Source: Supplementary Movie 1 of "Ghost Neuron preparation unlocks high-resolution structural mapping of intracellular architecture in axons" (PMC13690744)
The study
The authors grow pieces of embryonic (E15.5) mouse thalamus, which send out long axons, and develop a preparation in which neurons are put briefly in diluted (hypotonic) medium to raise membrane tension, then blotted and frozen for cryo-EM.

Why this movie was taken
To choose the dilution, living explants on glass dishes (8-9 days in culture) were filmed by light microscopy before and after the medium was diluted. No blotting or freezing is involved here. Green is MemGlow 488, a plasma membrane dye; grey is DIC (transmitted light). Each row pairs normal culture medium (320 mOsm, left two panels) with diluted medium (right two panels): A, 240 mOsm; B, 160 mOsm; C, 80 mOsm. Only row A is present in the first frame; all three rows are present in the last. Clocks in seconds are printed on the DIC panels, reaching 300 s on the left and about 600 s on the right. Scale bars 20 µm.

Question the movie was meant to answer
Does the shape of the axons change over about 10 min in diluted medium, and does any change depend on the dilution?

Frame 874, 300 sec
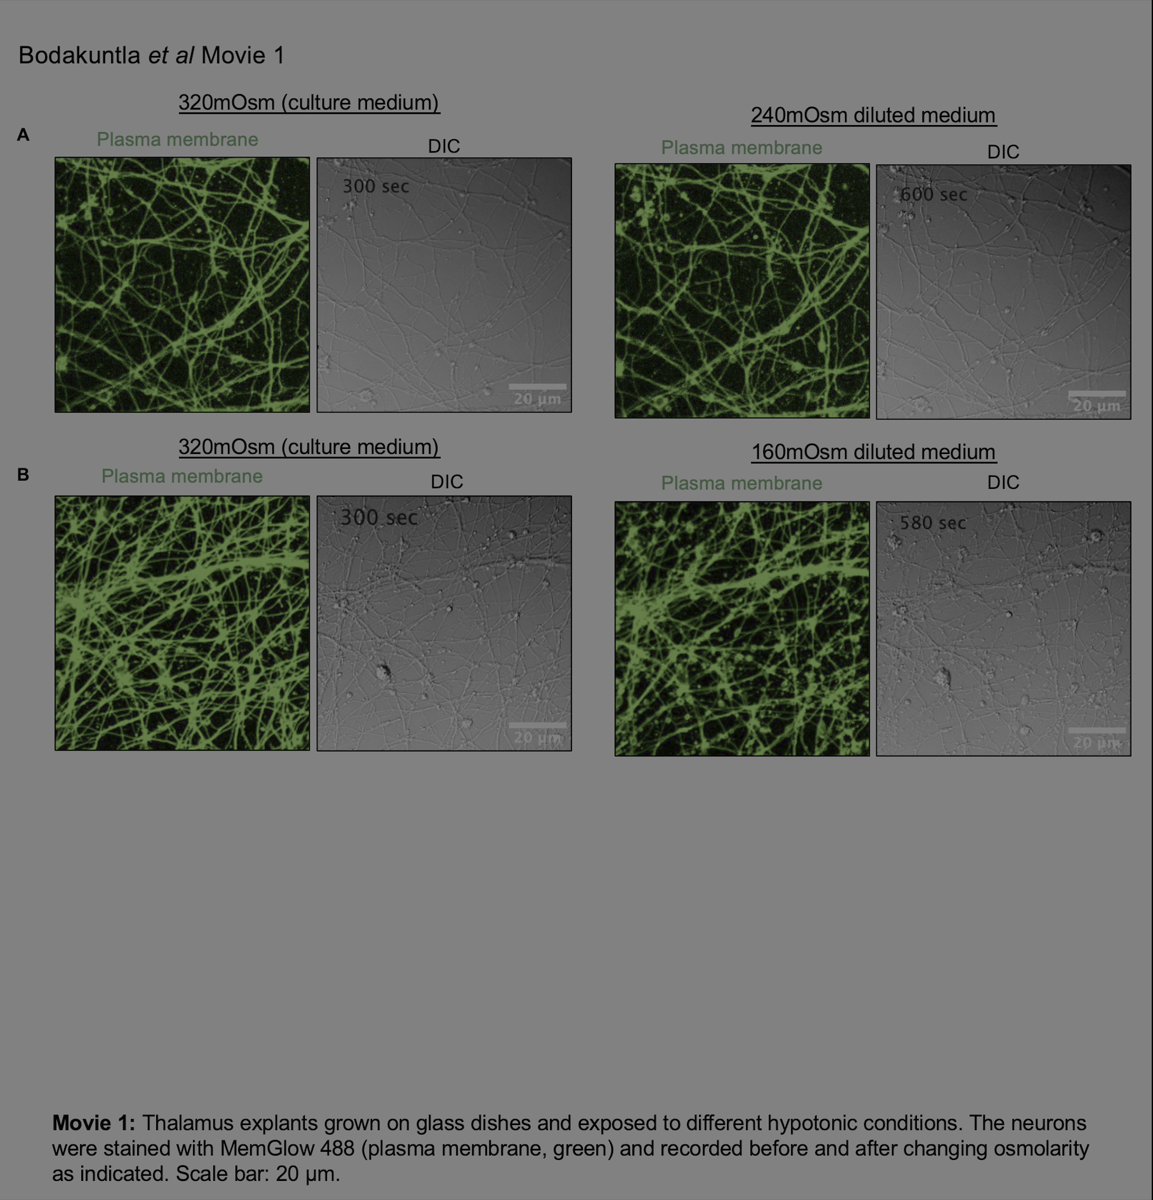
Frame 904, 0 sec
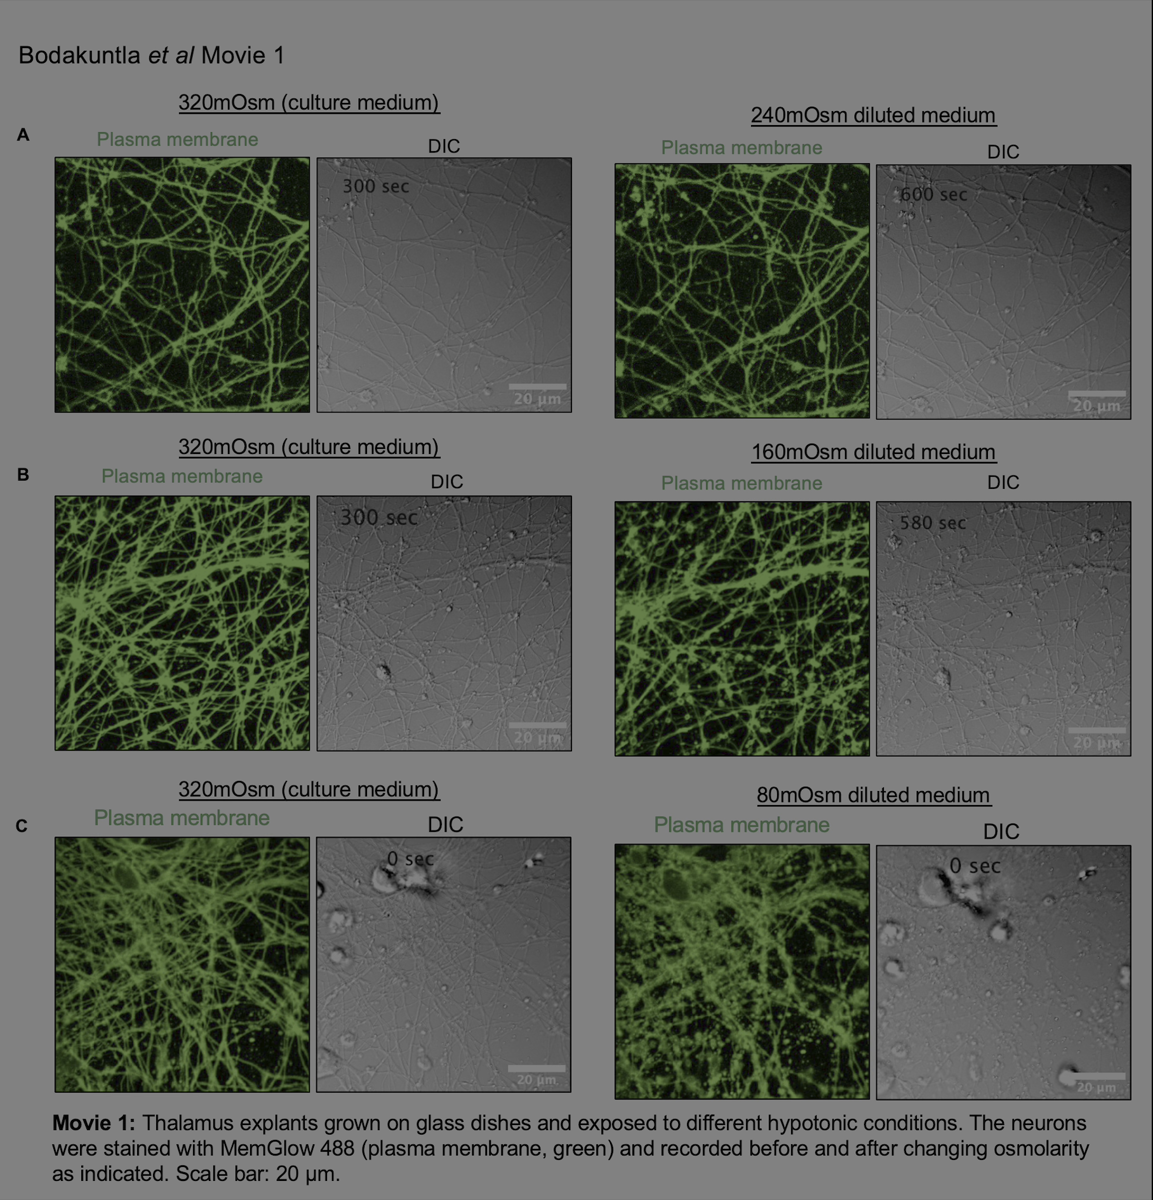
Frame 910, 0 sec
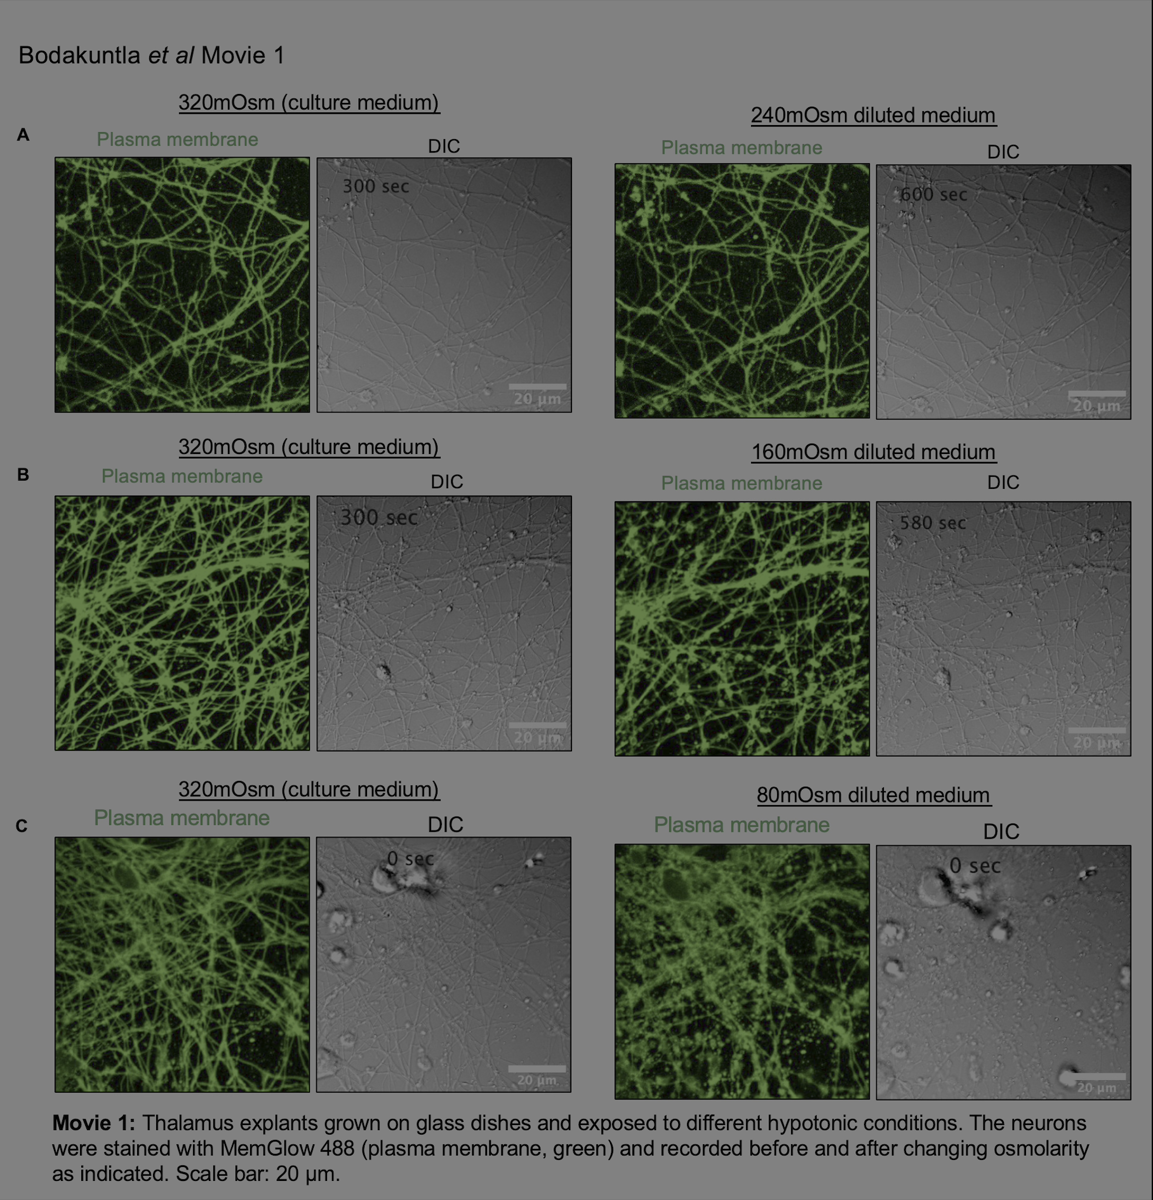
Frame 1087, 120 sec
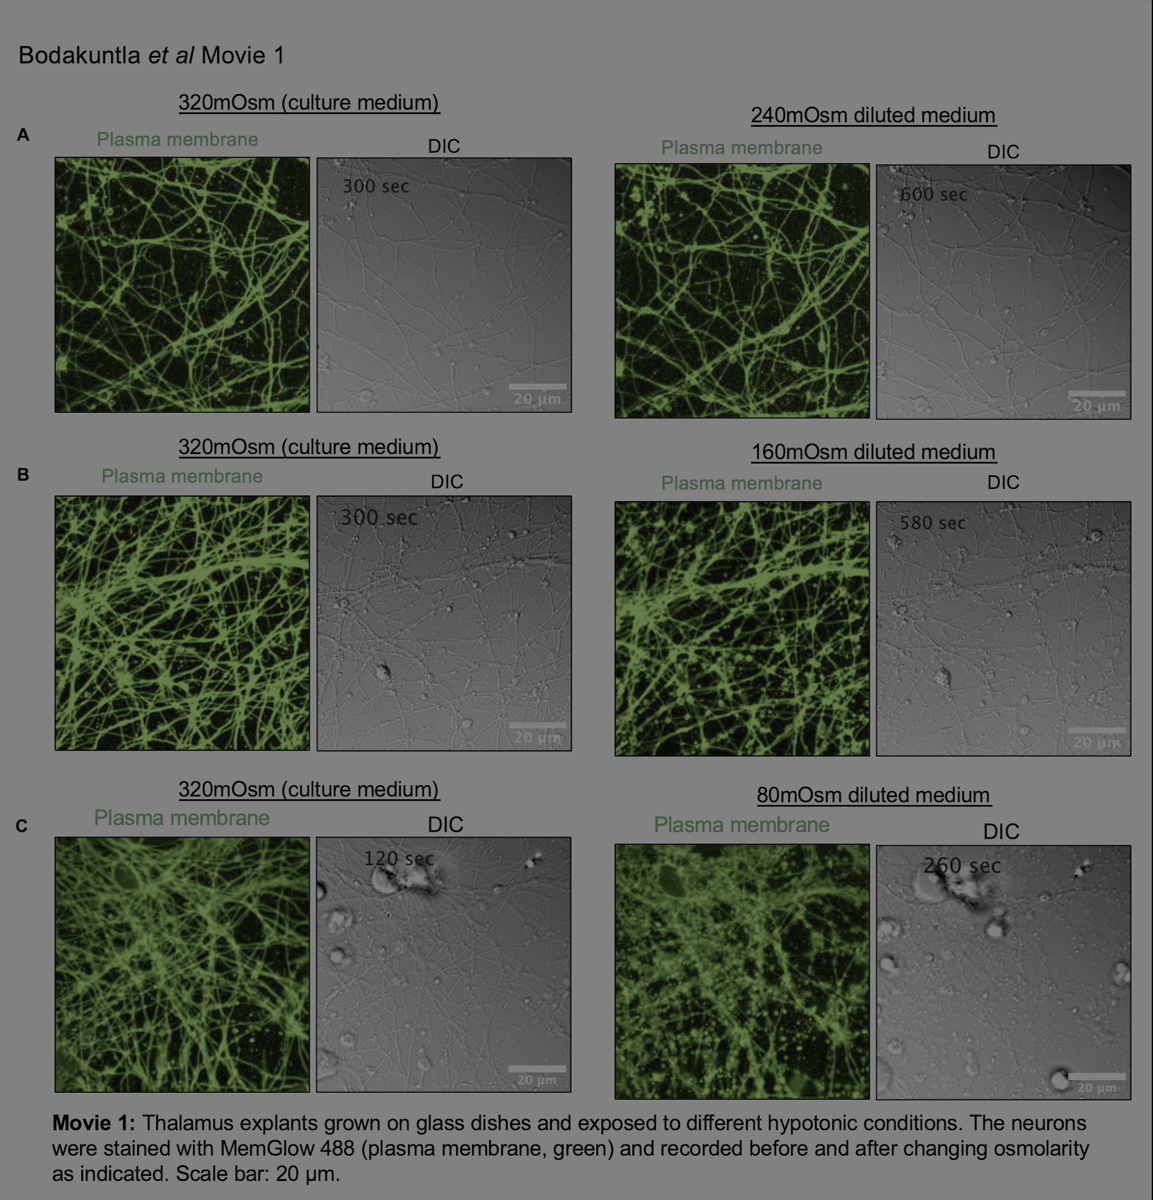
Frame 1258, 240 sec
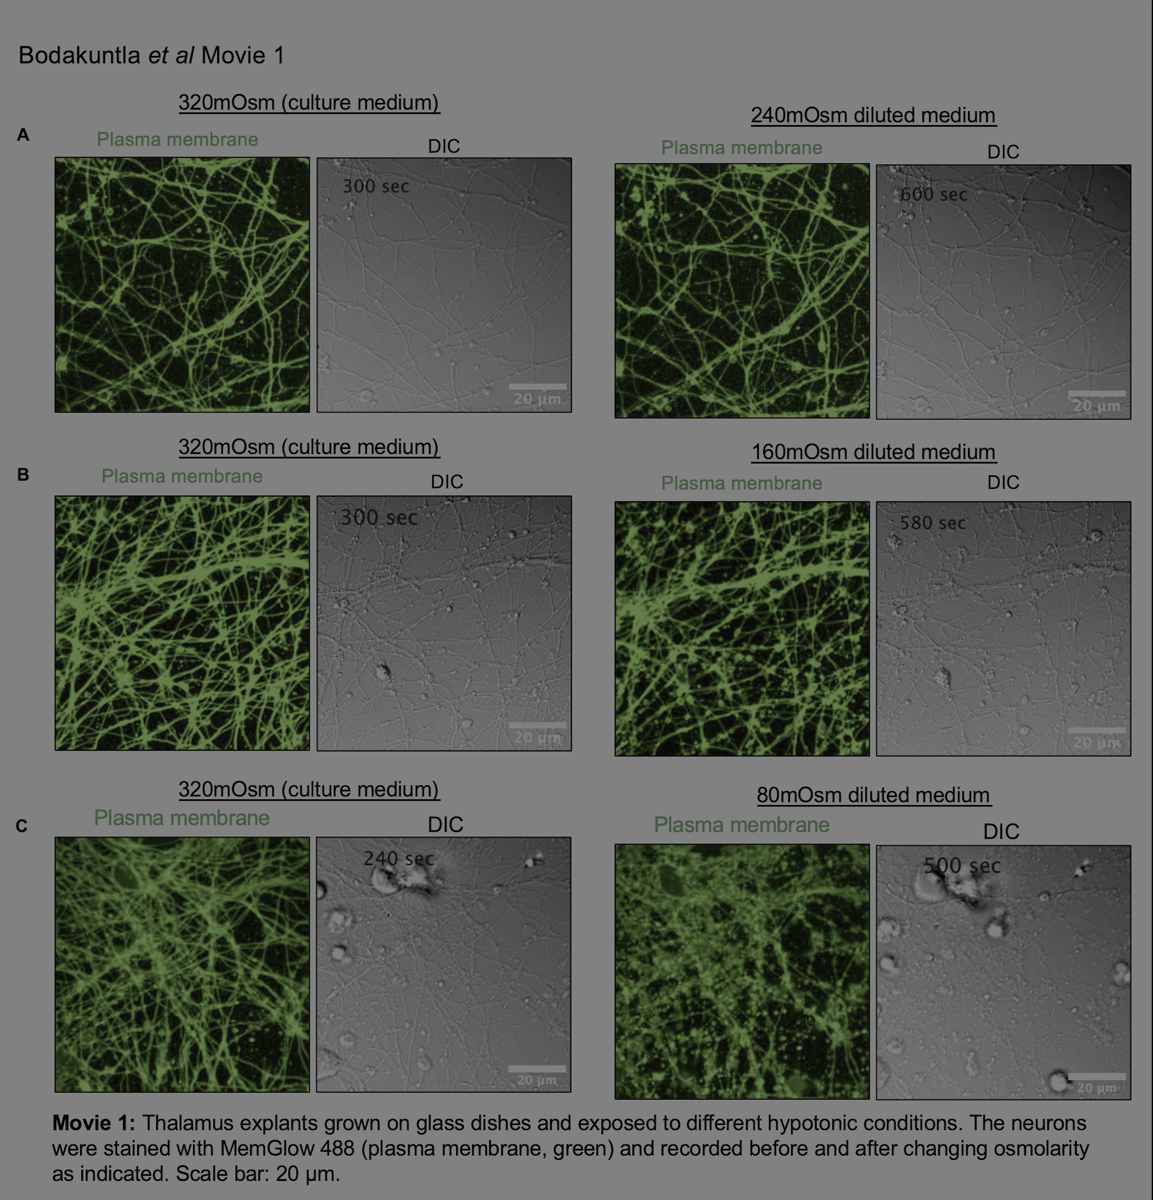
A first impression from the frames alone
Threads between beads keep fading for about four minutes after water entry should be over, then stop. At 80 mOsm the axons are already beaded in the first diluted frame. The beaded share of the MemGlow signal then rises by about a third up to 260 s and levels off by 500 s, while the beads keep their places. A tube about 1 µm wide should near osmotic balance within seconds to a minute or so. The slow phase therefore points to something else: membrane creeping from necks into beads, gradual failure of spectrin or microtubules (possibly calcium-driven), or neck scission. The plateau suggests a final state such as necks collapsed onto a residual cytoskeletal core. Drift and a small focus change could contribute to the fading.

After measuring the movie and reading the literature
Axon beads sharpen slightly after severe dilution
In the one field filmed closely after strong dilution, axons are already beaded in the first picture and the beads then take up slightly more of the membrane-dye signal over about ten minutes, but the threads between them fade no more than in milder dilution and the bead share shows no clear stop at four minutes.

The tests that would decide the mechanism (focus-locked stacks, exchange time, volume, neck continuity, cytoskeletal and calcium labels) cannot be run on this material. What follows is a description of one field, with one weak repeat.

When thalamic axons go from 320 to 80 mOsm, most of the change has happened by the first diluted picture. Straight fibres have become strings of beads, and a shape-based bead share has risen from 0.064 to about 0.097. The 160 mOsm panel also starts higher than its control. The first reader proposed that threads then fade for four minutes and stop.

A slow change exists in that field but is smaller. Bead share climbs to 0.117, an 18% gain (tile bootstrap 10-28%, all 9 tiles rising), while other panels of the movie change by -10 to +3%. By about 260 s the gain is 11%; the fitted time constant is 355 +/- 62 s, so no four-minute stop appears in this measure. Nor is it clearest in sparse areas: the lower-right tile gains 9%, the dense mat up to 36%.

Non-bead signal at 80 mOsm falls 11% and flattens near 240 s, which may be what the reader saw, but 240 mOsm loses 15% and 160 mOsm 8%. Thread fading is not special to 80 mOsm; what differs is bead signal, up 9%. On fixed masks the bead-to-thread ratio moves only -2 to +7%, no more than at 160 mOsm, which counts against membrane moving from necks to beads.

Simple defocus is unlikely: dots keep their width, DIC contrast is steady and blur lowers bead share. But a round cell comes into the MemGlow plane over the first 280 s and strands shift, so a change of level in a thick mat remains possible.

Movie 2 does not repeat it clearly: +8% at 80 mOsm, against +1% in its own control and +9% in another. At 0 mOsm, in one field, threads drop to 0.55-0.58 and share rises 34%, part of it bleaching. Movie 4 is a z-series.

The paper counts swellings at 80 mOsm and sees no breakage; its Fig. 2 image could not be viewed, and the text gives no time course. Osmotic enlargement of axon varicosities is known (PMC11706780). I regard this as ordinary late osmotic beading mixed with bleaching and movement; the cause is untested.

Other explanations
1) Focus level or sample movement (about 30%, may act together with the main one). For: a round cell at the lower edge comes up in the MemGlow plane from 25 to 69 grey levels over 0-280 s and then stays near 71; lateral drift is mostly early; the sparse box dips and recovers. Against: DIC contrast constant within about 2%; isolated dots keep rms radius (2.28 to 2.20 px, n=8); added blur lowers bead share (0.097 to 0.089). This excludes simple blurring, not a shift of level in a thick mat.
2) Bleaching/display scaling alone (about 5%). For: similar fade in other panels. Against: 0.85 gain and noise leave share unchanged, gamma 0.8-1.2 moves it about 2%.
3) Slow spectrin/microtubule failure, calcium, or membrane creep from necks to beads (about 8%). For: minutes-long course and beads that keep their places. Against: untested by any label here, and the fixed-mask ratio barely moves.
4) Neck scission or a stable core (about 2%). Against: no plateau shown in bead share; threads still visible at 600 s; the paper reports no breakage at 10 min and no microtubule-dye entry from hypotonic medium alone.

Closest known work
Nearest opened: PMC11706780: halving osmolarity to 150 mOsm enlarges axon varicosities by about 45% in width and 35% in length and lengthens connectors without changing their width, explained by membrane mechanics/pearling; frozen samples, so no live course. Left as new: only a minutes-long rise in bead share, in one live field. PMC13690744 (source, opened): the same swellings, counted; no kinetics. PMC7886671 (opened): review of rapid reversible varicosities from fluid puffing through TRPV4, calcium and microtubules; different stimulus. PMC7190353 (search only, not opened): spectrin as tension buffer. Work on osmotic beading of PC12/chick neurites over minutes is recalled from memory; title searches did not find it here, so it is a lead, and it may well remove what novelty is left.

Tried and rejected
Difference-of-Gaussian bead share did not detect the obvious 320-to-80 change (0.025 to 0.025), so its flat course (falling slightly at 80) was not used as evidence. Fixed masks from first or last frames bias the ratio in opposite directions; both reported. First blobness script failed, rerun. Blur, noise, gain and gamma do not produce the rise; half-pixel resampling lowers share by about 3%. At 0 mOsm the fixed-mask ratio is +14% to +48% by mask; its own 320 panel already gives +10 to +13% in a shorter recording, so only the larger figure and the images stand out. The same share measure is also higher at 160 mOsm (0.077) than in its 320 panel (0.043-0.049) from the first diluted frame, although the paper finds no significant swelling there; so the fast step is not unique to 80 mOsm by this measure. Display clipping: about 4% of pixels in the 160 row, 1% in the 240 row, 0.2-0.4% in the 80 row, so absolute intensities between rows are weak evidence.

